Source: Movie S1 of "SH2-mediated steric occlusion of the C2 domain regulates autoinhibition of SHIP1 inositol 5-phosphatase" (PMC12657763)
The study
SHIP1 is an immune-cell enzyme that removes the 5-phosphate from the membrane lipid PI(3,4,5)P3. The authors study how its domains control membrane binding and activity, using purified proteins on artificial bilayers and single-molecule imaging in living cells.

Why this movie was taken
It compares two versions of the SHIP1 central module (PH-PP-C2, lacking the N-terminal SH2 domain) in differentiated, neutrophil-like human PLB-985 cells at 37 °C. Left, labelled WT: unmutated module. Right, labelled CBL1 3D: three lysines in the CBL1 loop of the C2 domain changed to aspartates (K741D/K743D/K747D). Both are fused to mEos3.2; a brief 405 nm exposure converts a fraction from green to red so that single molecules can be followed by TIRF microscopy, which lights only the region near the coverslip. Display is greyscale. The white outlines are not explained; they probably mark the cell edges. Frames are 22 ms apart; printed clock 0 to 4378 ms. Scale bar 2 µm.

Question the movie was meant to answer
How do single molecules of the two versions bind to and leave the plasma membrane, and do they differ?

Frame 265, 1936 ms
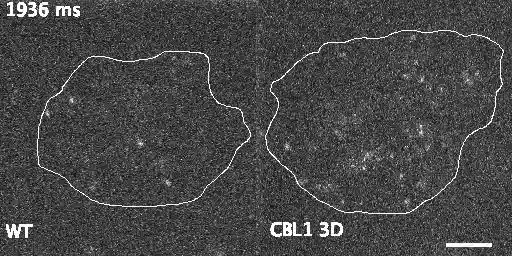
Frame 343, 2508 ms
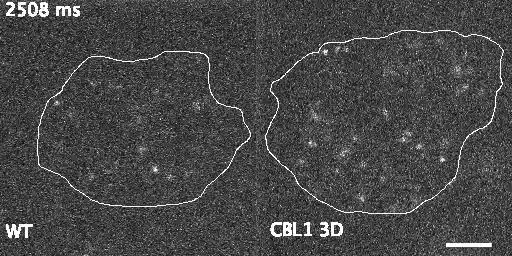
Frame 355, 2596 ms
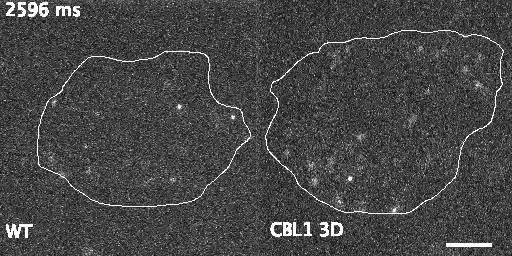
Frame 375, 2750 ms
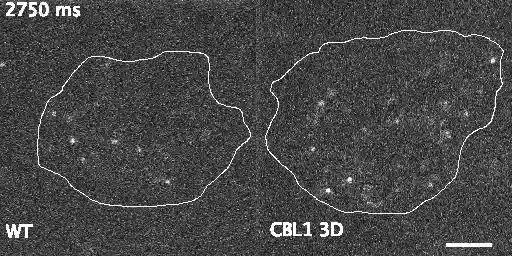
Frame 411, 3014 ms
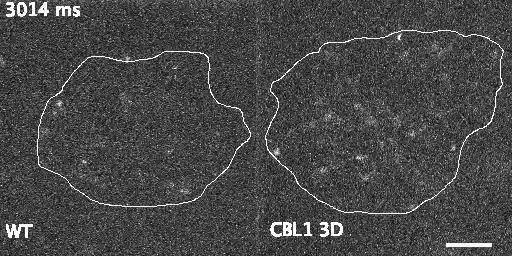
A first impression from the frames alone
A docking patch switches on around 1.6 s and is reused for about 2 s while staying in place. Seen: this place is mostly dark early, is occupied in most views from 1606 ms, and still carries signal within a few tenths of a micrometre through 3498 and 3608 ms. At times it holds two neighbouring molecules (3058–3168 ms). Late onset and split spots argue against fixed background. Inference: the patch outlives individual molecules several times over, so it is probably a membrane domain or protein assembly with its own lifetime. The movie gives no marker for its identity.

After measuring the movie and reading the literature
A long-lived wandering spot, not repeated brief landings
At 1 site in 1 cell, what looked like a patch where SHIP1 molecules kept landing is better described as one spot, or two in succession, that lasted far longer than usual and wandered slowly, although what held it there is unknown.

No marker, control protein or second cell was available, so what follows is about the behaviour of one site in one cell, not its cause.

SHIP1's central module normally stays on the neutrophil membrane for about a tenth of a second. The first reader saw a place near the lower right edge of the WT cell light up at about 1.6 s and proposed a patch where molecule after molecule lands.

The light is real. A spot is linked in 93 of 93 camera frames from 1.63 to 3.65 s, as two tracks that overlap at 2.9 s. The place then goes dark and a further spot appears from about 4.1 s. But it does not sit still: it wanders over about 20 pixels in small steps, 6.6 square pixels on average against 73 with frames shuffled. The bright neighbour at 3.06-3.17 s is a separate spot.

Repeated brief landings explain this poorly. Added to real background at the observed brightness, they never reached the observed occupancy (0 of 87 runs) or track length (0 of 50), whereas one continuous simulated spot reached that length in 94% of 50. The spot is about as bright and wide as an ordinary one.

Several results pull the other way. The landing count at the site shows no step at onset, but the control showed this count has little power, and starts lasting two or more frames were about twice the cell average over the whole movie (11 against 5.8, p 0.035). Doublets appear in 12 of 93 frames, so one emitter is not the whole story. Landings at double the brightness produced such a track in 14% of runs. Successive molecules held for a second or so remain possible: 25% of such runs matched the occupancy.

The site is not unique: 8 of 288 WT tracks last 20 frames or more, 6 of them elsewhere, and 6 of 1033 in the 3D cell. The source paper plots mean dwell per cell only. The same group's 2023 paper already reported that 1-2% of these molecules fall outside the main population, and suggested invaginations or assemblies. This spot fits that tail.

Long tracks seemed to cluster in space, but after merging fragments the WT evidence falls to p 0.035 or 0.20, and the 3D cell's to 0.002 or 0.039. That is a weak lead. Distances in micrometres cannot be fixed, because the scale bars of movie and figure disagree.

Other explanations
1. Fixed patch reused by ordinary brief landings (first reader): about 7%. For: late onset, doublets, return at 4.1 s, site-wide excess of tracks of 2 or more frames (11 against 5.8, p 0.035). Against: 0 of 87 matched-brightness runs reach the occupancy, 0 of 50 the track length; smooth path. The landing count alone cannot exclude it, because of low power.
2. A local domain that prolongs dwell, used by several molecules in turn: about 20%. For: handover at 2.9 s, third track at 4.1 s, 25% of runs with 1 s dwell reach the occupancy. Against: not separable from blinking or from one object split by the linker. The spatial clustering of long tracks weakens once fragments are merged.
3. Random chaining by the linker: under 3%. Longest chance run in 100 re-placements 26 frames, against 61 and 35.
4. Drift, fixed background or display artefact: under 2%.

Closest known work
Nearest, opened: PMC10448276, the same group's 2023 paper on mEos-SHIP1(PH-PP-C2) in PLB-985 cells. Same: construct, cells, and a tail of 1-2% of molecules outside the single exponential (tau 38 ms), suggested to be confined in membrane invaginations or molecular assemblies; here 8 of 288 tracks in one cell. Also reports a diffuse cloud of molecules moving in and out of focus. Different: in the passages read, no single place is followed in time. What is left as new: only the description of one 2 s example.
PMC12657763, opened: the source; averages only.
Titles or abstract openings only, not opened: PMC7048775 and PMC4161299 (PTEN single molecules), PMC10170156 (EGFR confinement).

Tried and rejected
Fixed-aperture trace: misleading, the spot leaves the aperture near 2.1 s. First cell mask leaked over both panels; rebuilt. Landing count as a decisive test: rejected after the injection control showed low power. MSD shape: ambiguous. Unmerged clustering (WT 5 pairs, p 0.001; 3D 12 pairs, p<=0.0015): replaced by the merged test. Movie S2 as control: no cells. Simulations assume a spot brightness, a Gaussian patch and the same background at three quiet places.

